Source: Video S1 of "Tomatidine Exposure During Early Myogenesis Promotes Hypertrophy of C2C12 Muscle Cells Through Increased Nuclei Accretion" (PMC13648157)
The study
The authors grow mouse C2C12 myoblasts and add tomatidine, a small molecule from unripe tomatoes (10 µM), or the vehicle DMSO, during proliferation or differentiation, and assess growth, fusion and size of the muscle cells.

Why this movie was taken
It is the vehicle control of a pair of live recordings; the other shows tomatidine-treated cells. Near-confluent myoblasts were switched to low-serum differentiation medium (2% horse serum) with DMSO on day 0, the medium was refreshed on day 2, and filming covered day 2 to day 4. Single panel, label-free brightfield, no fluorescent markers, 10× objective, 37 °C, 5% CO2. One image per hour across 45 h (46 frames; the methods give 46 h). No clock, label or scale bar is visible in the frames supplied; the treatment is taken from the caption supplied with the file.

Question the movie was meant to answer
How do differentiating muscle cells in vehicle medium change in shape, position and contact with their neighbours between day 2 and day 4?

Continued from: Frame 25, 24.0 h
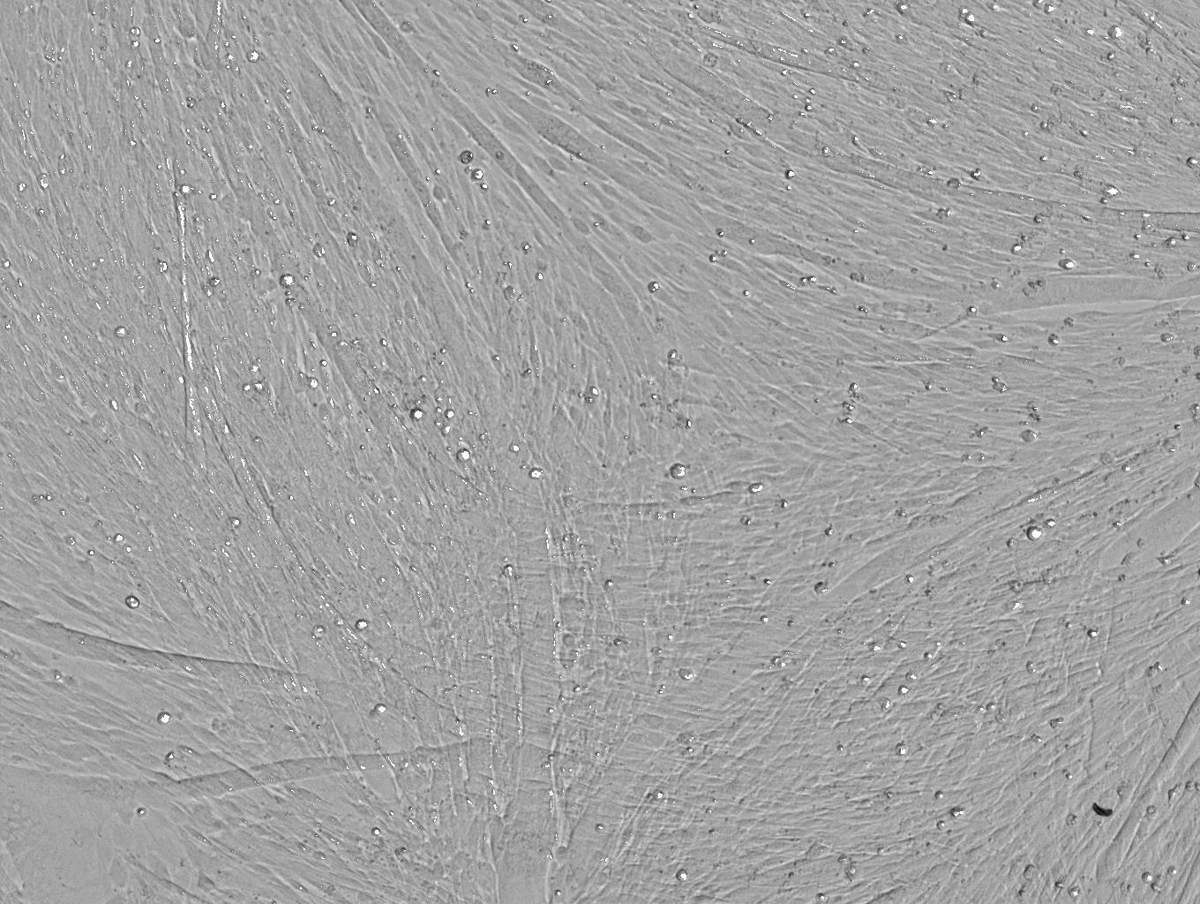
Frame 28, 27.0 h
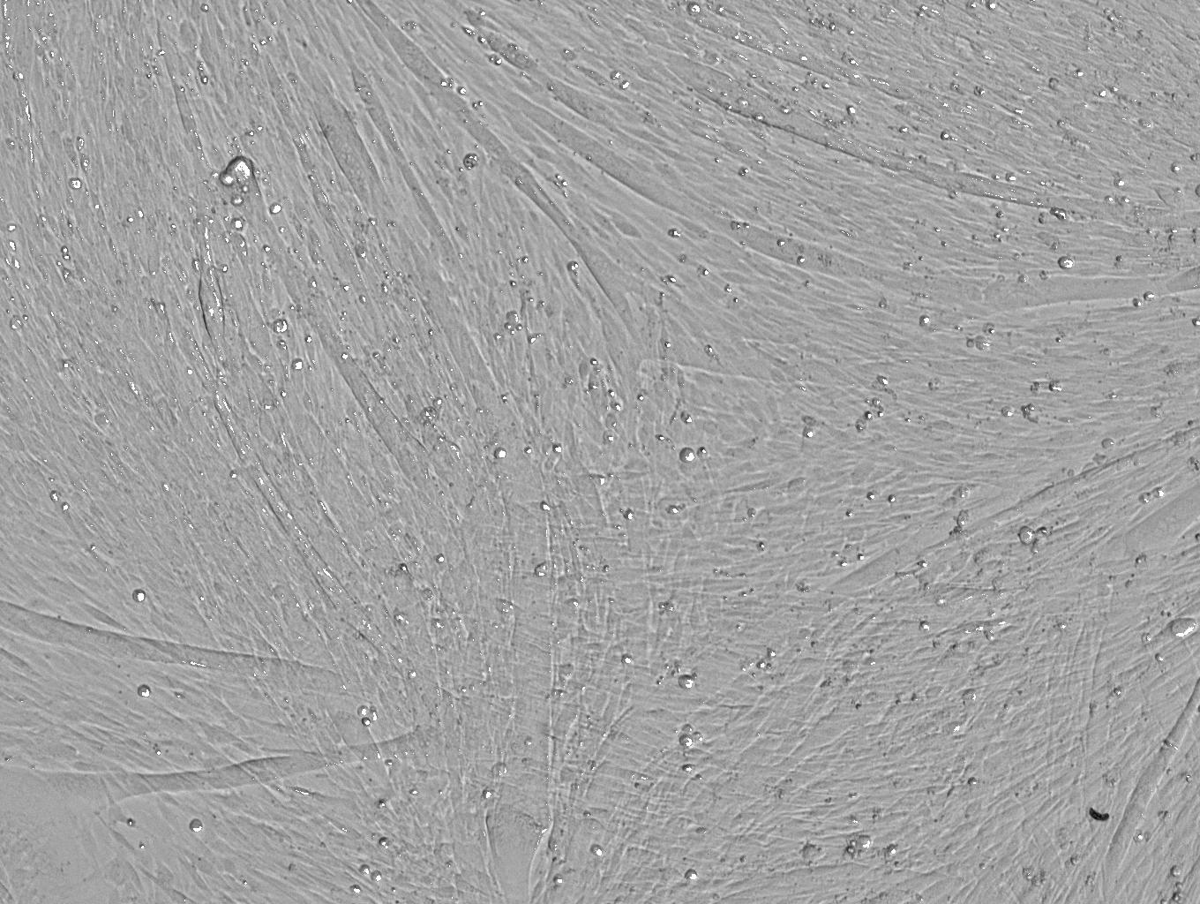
The meeting point of the cell domains has shifted, while single strands come apart or extend. Until 21 h the directions clash just right of centre, with a comet-like bend in the alignment lying below it. Between 21 and 27 h the bend disappears and one trefoil-like meeting point remains about a seventh of the field width away, toward the bottom centre. In primary myoblasts, contractile defects of opposite kind are known to approach and cancel (PMC13594122); overlapping layers complicate that reading here.

The far-left strand dims by 25 to 26 h and is left by 27 h as short, bowed segments, as if it had lost tension or partly detached, so it need not be a fused myotube. A large refractile body appears near its upper end, perhaps a rounded-up cell, but equally a loose one drifting in.

The border strand regains a sharp distal end and reaches farther toward the junction. In the upper-right domain, separate patchy segments resolve into one long, tapering band, consistent with end-to-end fusion, though thickening of an existing cell could look alike.

Beside the sparse patch, the upper strand's inner end reaches inward again, while the lower strand's inner end retreats, mostly by 26 h.

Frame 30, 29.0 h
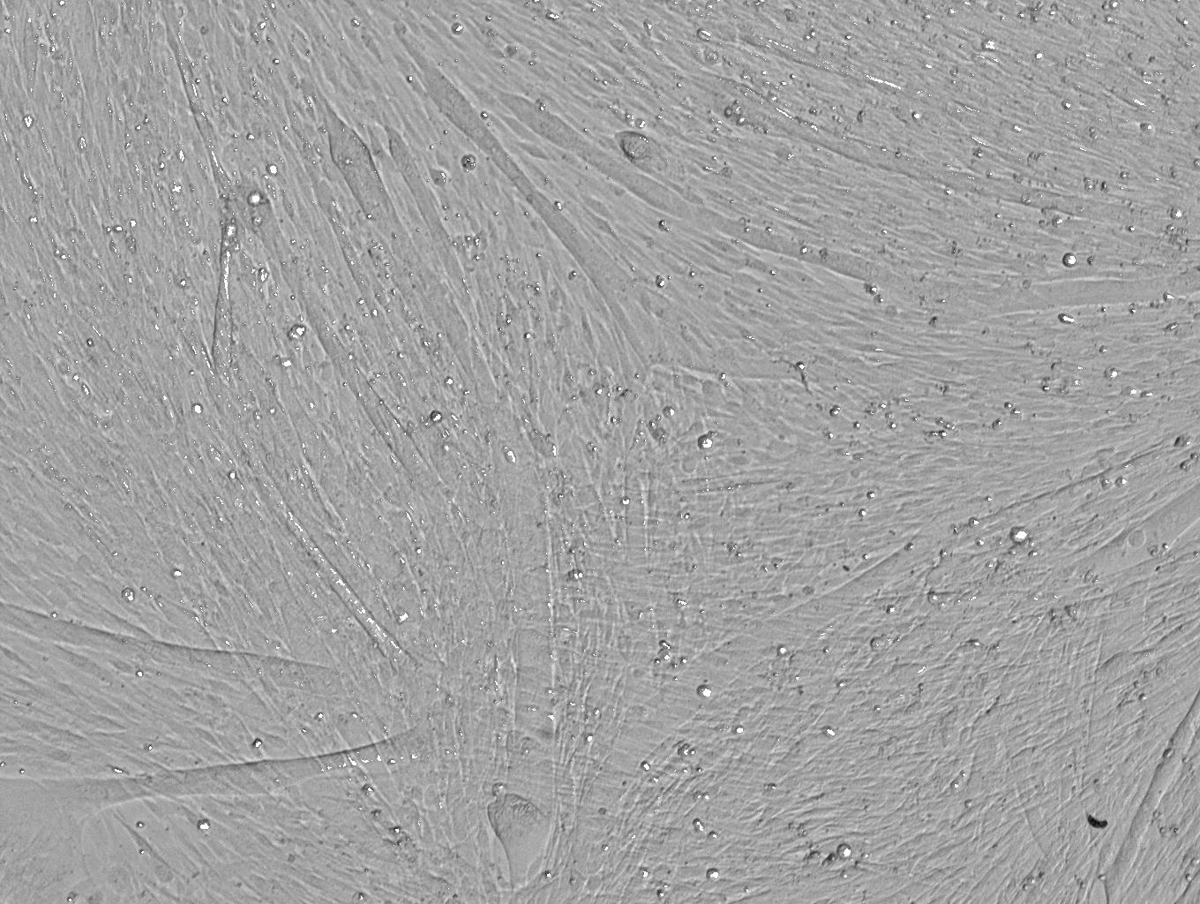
Muscle cells bordering the junction are thickening and shifting along their alignment, while contacts elsewhere loosen. The border strand becomes one broad, smooth band reaching farther toward the centre. Its rear now tapers inside the field instead of running clearly to the top edge, so the whole cell may be gliding forward as well as widening. An oval, granular body appears beside the band beyond it at 28 h and sits farther down by 29 h. It is probably a rounded cell, perhaps the earlier granular one, with no visible merging.

At the bottom centre, a smooth area between steep processes gains a dark, domed front lined with granules and a tapering rear. It may be a broad cell end drawing inward, or a gap being closed by its neighbours.

In the far-left region, the refractile body collapses into a low patch with small bright remnants by 28 h, fitting death or respreading. Below it, the bowed segments become one short, straight, pointed strand, consistent with renewed tension. The thinner line nearby sharpens and runs inward toward the lower strand within an hour, too abruptly to show growth alone.

The long upper-right band loses its continuous outline, weakening my 27 h suggestion of end-to-end fusion.

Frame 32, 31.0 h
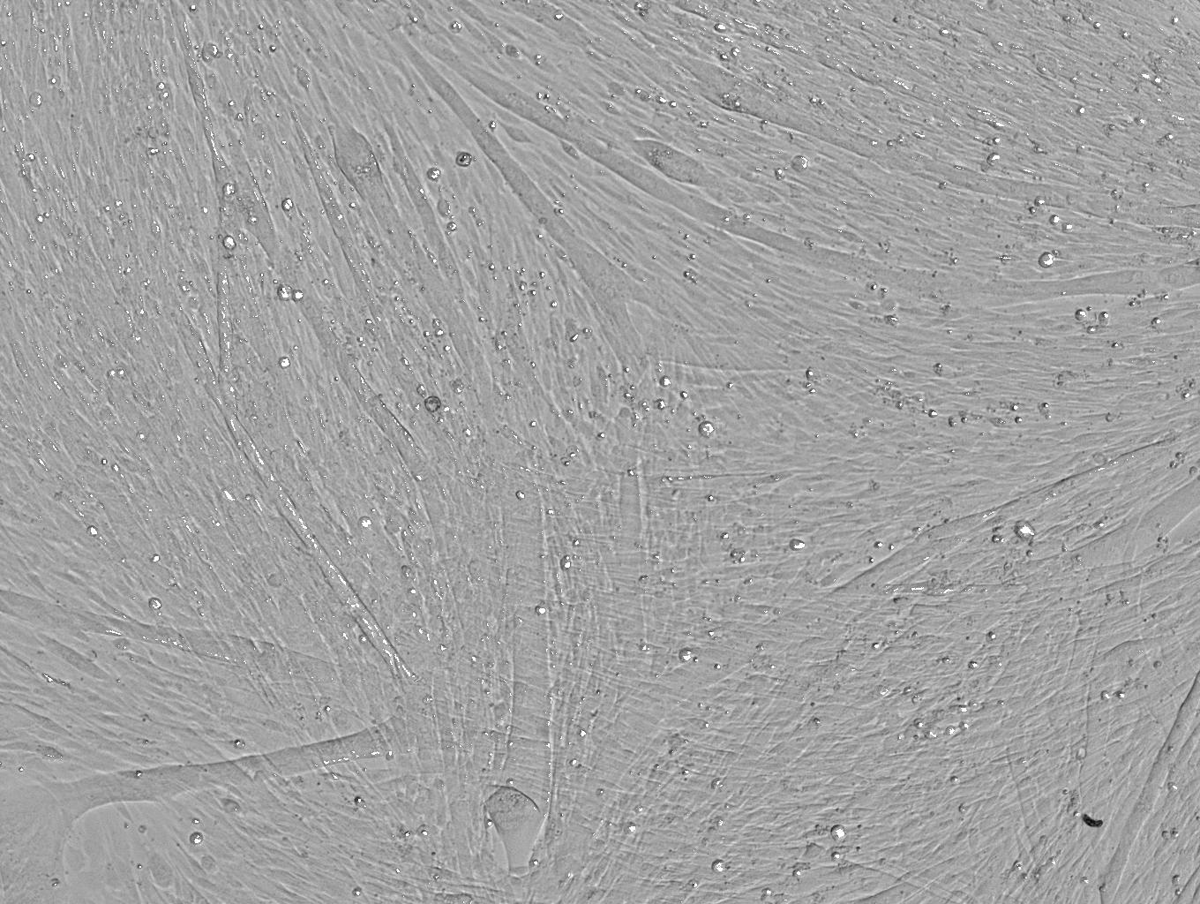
Two aligned muscle cells in the upper-right domain are probably linking end to end. Ordinary spindles separate the band beyond the border strand from the strand touching the broad right-edge band until about 28 h; their edges then run together, and by 30 to 31 h one smooth, curved outline spans both. This is the strongest candidate here for myotube joining, though close overlap would look the same. The oval body beside the first band moves farther down and becomes spindle-shaped, lying flush along it, but its outline remains distinct.

The border strand narrows through its middle while its leading end flattens into a broad fan near the junction, as if spreading on the cells there. Its thin rear is again traceable toward the top edge, weakening my 29 h suggestion that the whole cell was gliding forward.

In the far-left region, the short strand and the thinner line below now lie almost tip to tip; mechanical coupling or end-to-end joining is possible, though unproven.

Beside the sparse patch, the lower strand begins to tilt more steeply; its inner end draws back slightly and becomes blunt while its outer foot sharpens, consistent with actomyosin contraction. The upper strand loses its smooth edge, probably by flattening or loosening.

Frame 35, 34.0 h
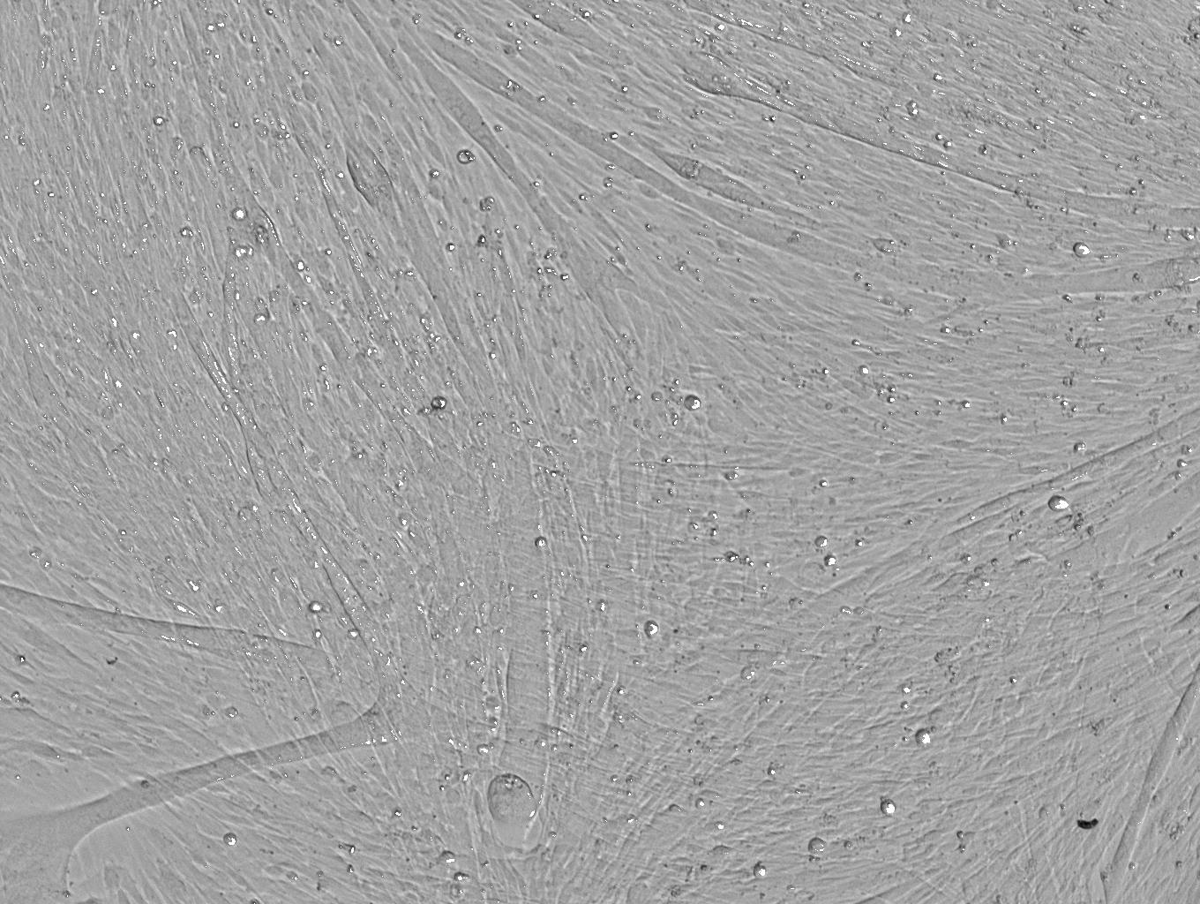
Existing muscle cells are recovering sharp, continuous outlines, and one is changing direction. In the upper-right domain, broken segments at 33 h become one long, smooth-edged band with a pointed inner end by 34 h. Because this band has already gained and lost that outline, repeated thickening and flattening of one cell now seems likelier than fresh fusion. Below it, the curved band stays continuous across its likely join. Beside the sparse patch, the upper strand likewise regains a crisp edge, showing its 31 h loosening was temporary.

The lower strand keeps tilting, its outer foot moving down across the patch, which suggests unequal pull on its attachments. Its blunt inner end sharpens and bends by 33 to 34 h toward the lower tip of the far-left strand, perhaps exploring or pulling on a neighbour; contact is not proven. That far-left strand is itself breaking into segments, weakening the idea that it had joined end to end.

The body beside the curved band stretches into a long spindle, supporting respreading along that band, but remains distinct. The border strand's leading fan shrinks, so its spreading was not sustained.

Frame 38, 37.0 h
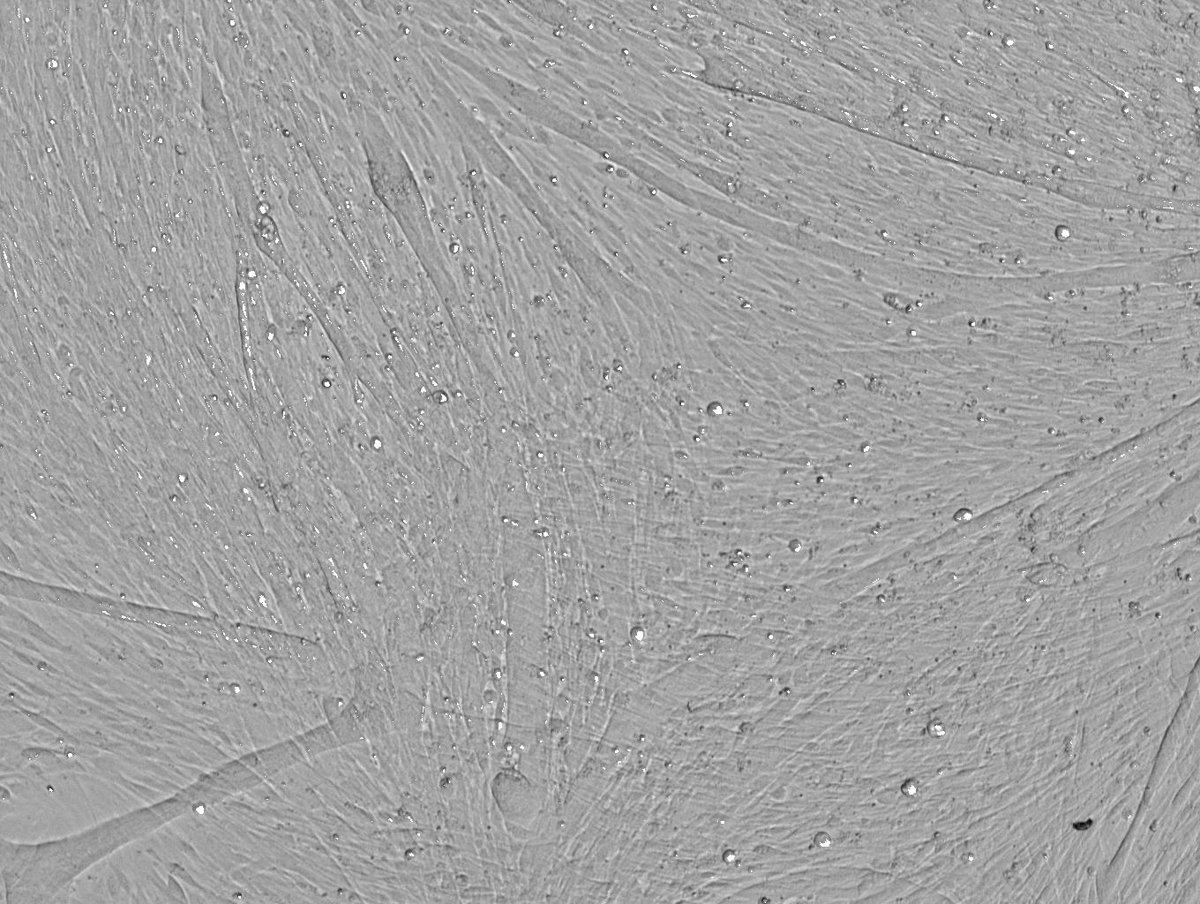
The lower strand beside the sparse patch is pivoting as a whole. It has turned by about 15° since 29 h, roughly half of that since 34 h, with its broad outer foot swinging down across the patch while its inner end stays near the steep processes. The turn is gradual, so one cell is reorienting; unequal actomyosin pull on its attachments is a probable cause. Its hooked inner end lies close to the far-left strand's tip at 35 to 36 h, then blunts by 37 h as that strand breaks up. Any contact was brief, consistent with probing or pulling rather than fusion.

The curved upper-right band stays continuous across its likely join. The spindle-shaped body beside it slides a little farther along and is still faintly traceable at 37 h, so it is flattening rather than clearly fusing.

In the upper-left domain, the compact granular body becomes the wide head of a long tapering band by 37 h, so that cell is elongating or spreading toward the junction. Vesicle-like bodies gather at the domed front in the bottom centre from 36 h. The border strand looks broader near its leading end and fainter at its rear.

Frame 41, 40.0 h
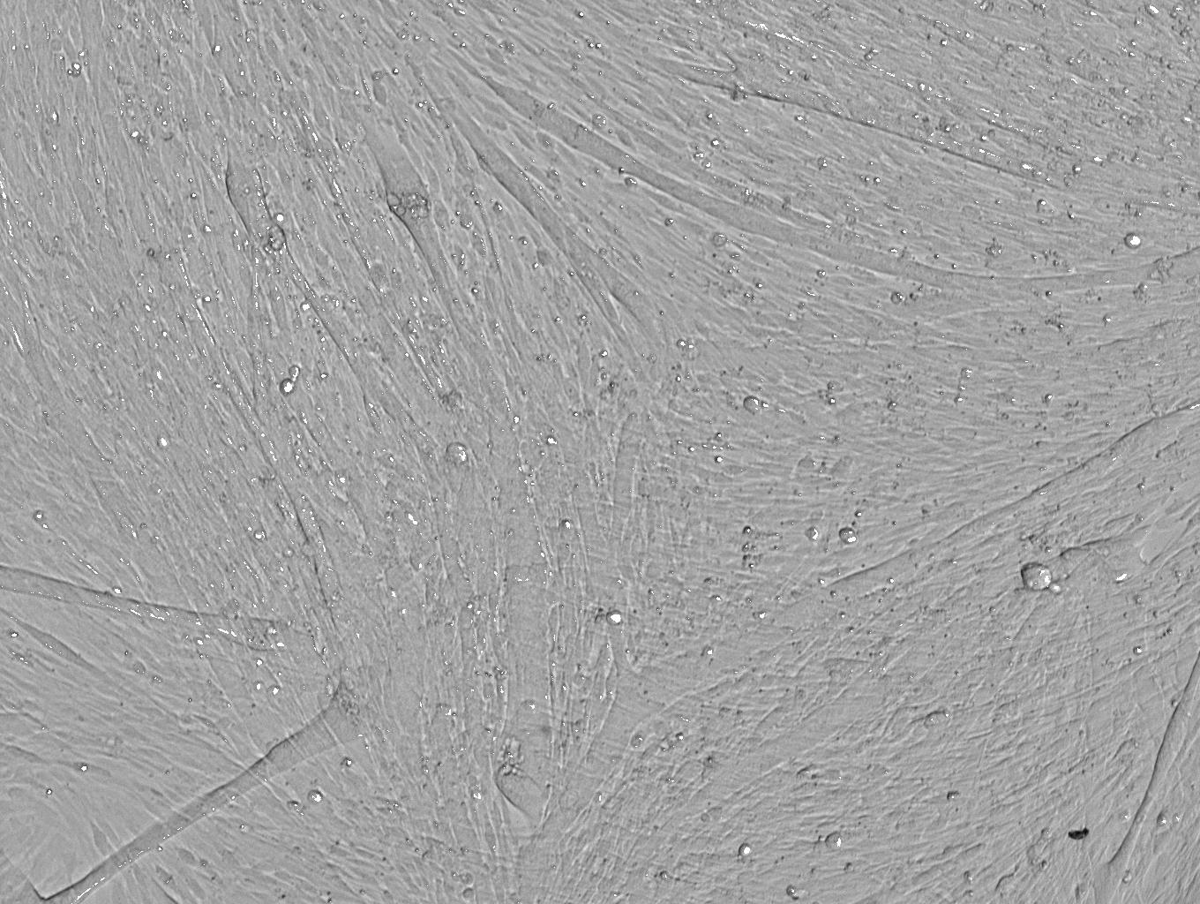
The lower strand swings on sharply, turning by a further 13° or so since 37 h, most of it within the first hour, while the likely end-to-end join in the upper-right domain holds. The strand straightens and narrows, and its broad outer foot shrinks to a sharp corner at the bottom edge by 40 h, as if actomyosin tension were drawing a spread cell end into a few firm attachments; part of the foot may simply have left the field. Its inner end again lies close to a newly sharpened far-left line, without clear contact.

The curved upper-right band stays largely continuous across the former join, which favours lasting union over chance overlap but does not prove fusion. The border strand becomes sharper and reaches slightly farther toward the junction, while its rear has faded well inside the field, so it may be shortening or gliding.

The tapering band's wide head narrows, and a cluster of vesicle-like bodies gathers there from 38 h. My 37 h reading of sustained spreading now looks doubtful; retraction, blebbing or an attached dying cell is possible. In the lower-right domain, a large rounded body appears by 40 h where a flat oval outline lay earlier, probably a cell losing adhesion, though it could have drifted in.

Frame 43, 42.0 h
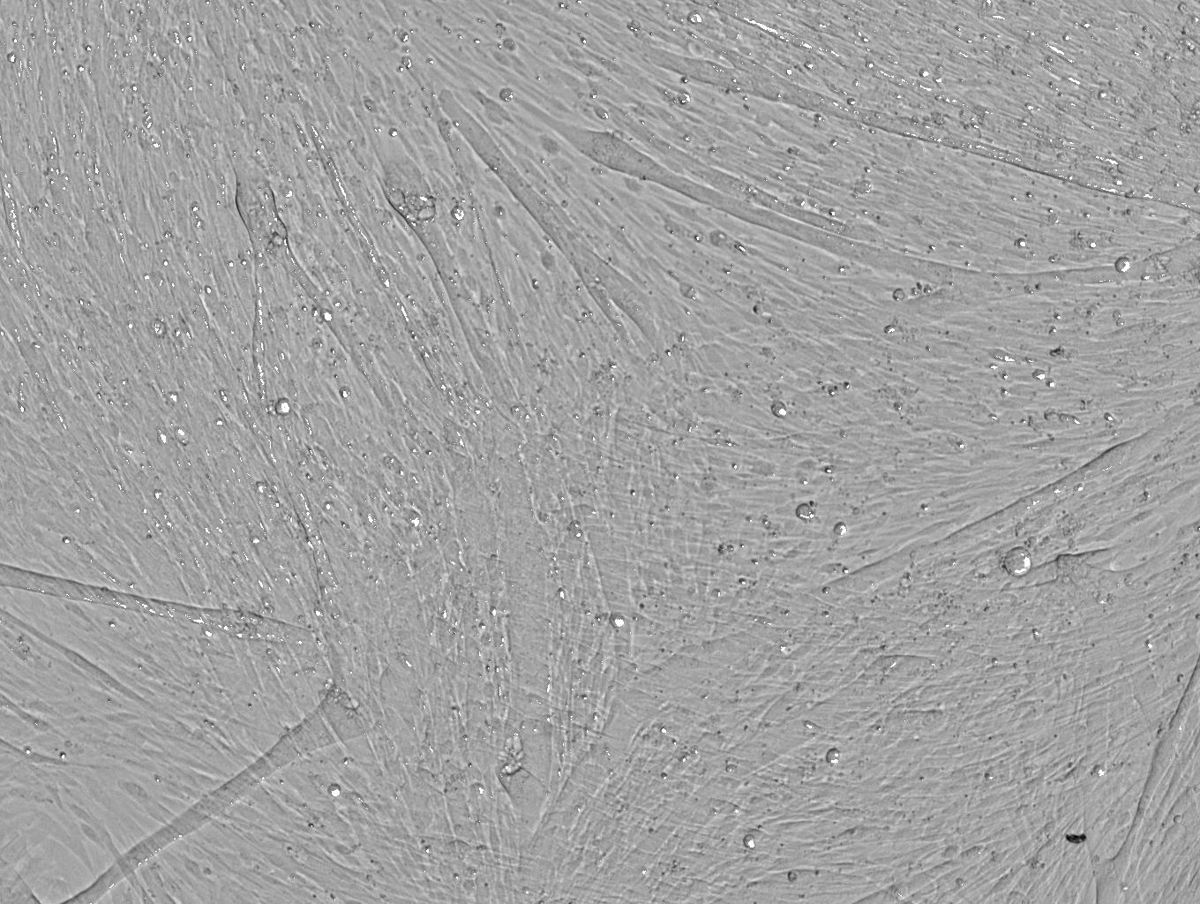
The curved upper-right band is drawing in its upper end. Its tapered end becomes a blunt, wide head by 41 h and shifts a little farther down the band by 42 h. Actomyosin pulling a poorly anchored end inward would fit, as would the whole cell gliding forward. The rest stays continuous across the former join, so the two parts still behave as one unit, but a narrow pointed strand now shows along its upper side. It may be a neighbour adhering there or an overlapping component, so fusion remains unproven.

Beside the sparse patch, the lower strand keeps turning, more slowly, and its sharp outer corner passes out of the field by 42 h, so whether that attachment held or let go cannot be seen. The upper strand's inner end reaches toward the lower strand's, without clear contact.

In the lower-right domain, the rounded body stays spherical for two hours, favouring lost adhesion or death over brief mitotic rounding. A smooth pale area beside it shrinks, probably a small gap being covered by neighbours.

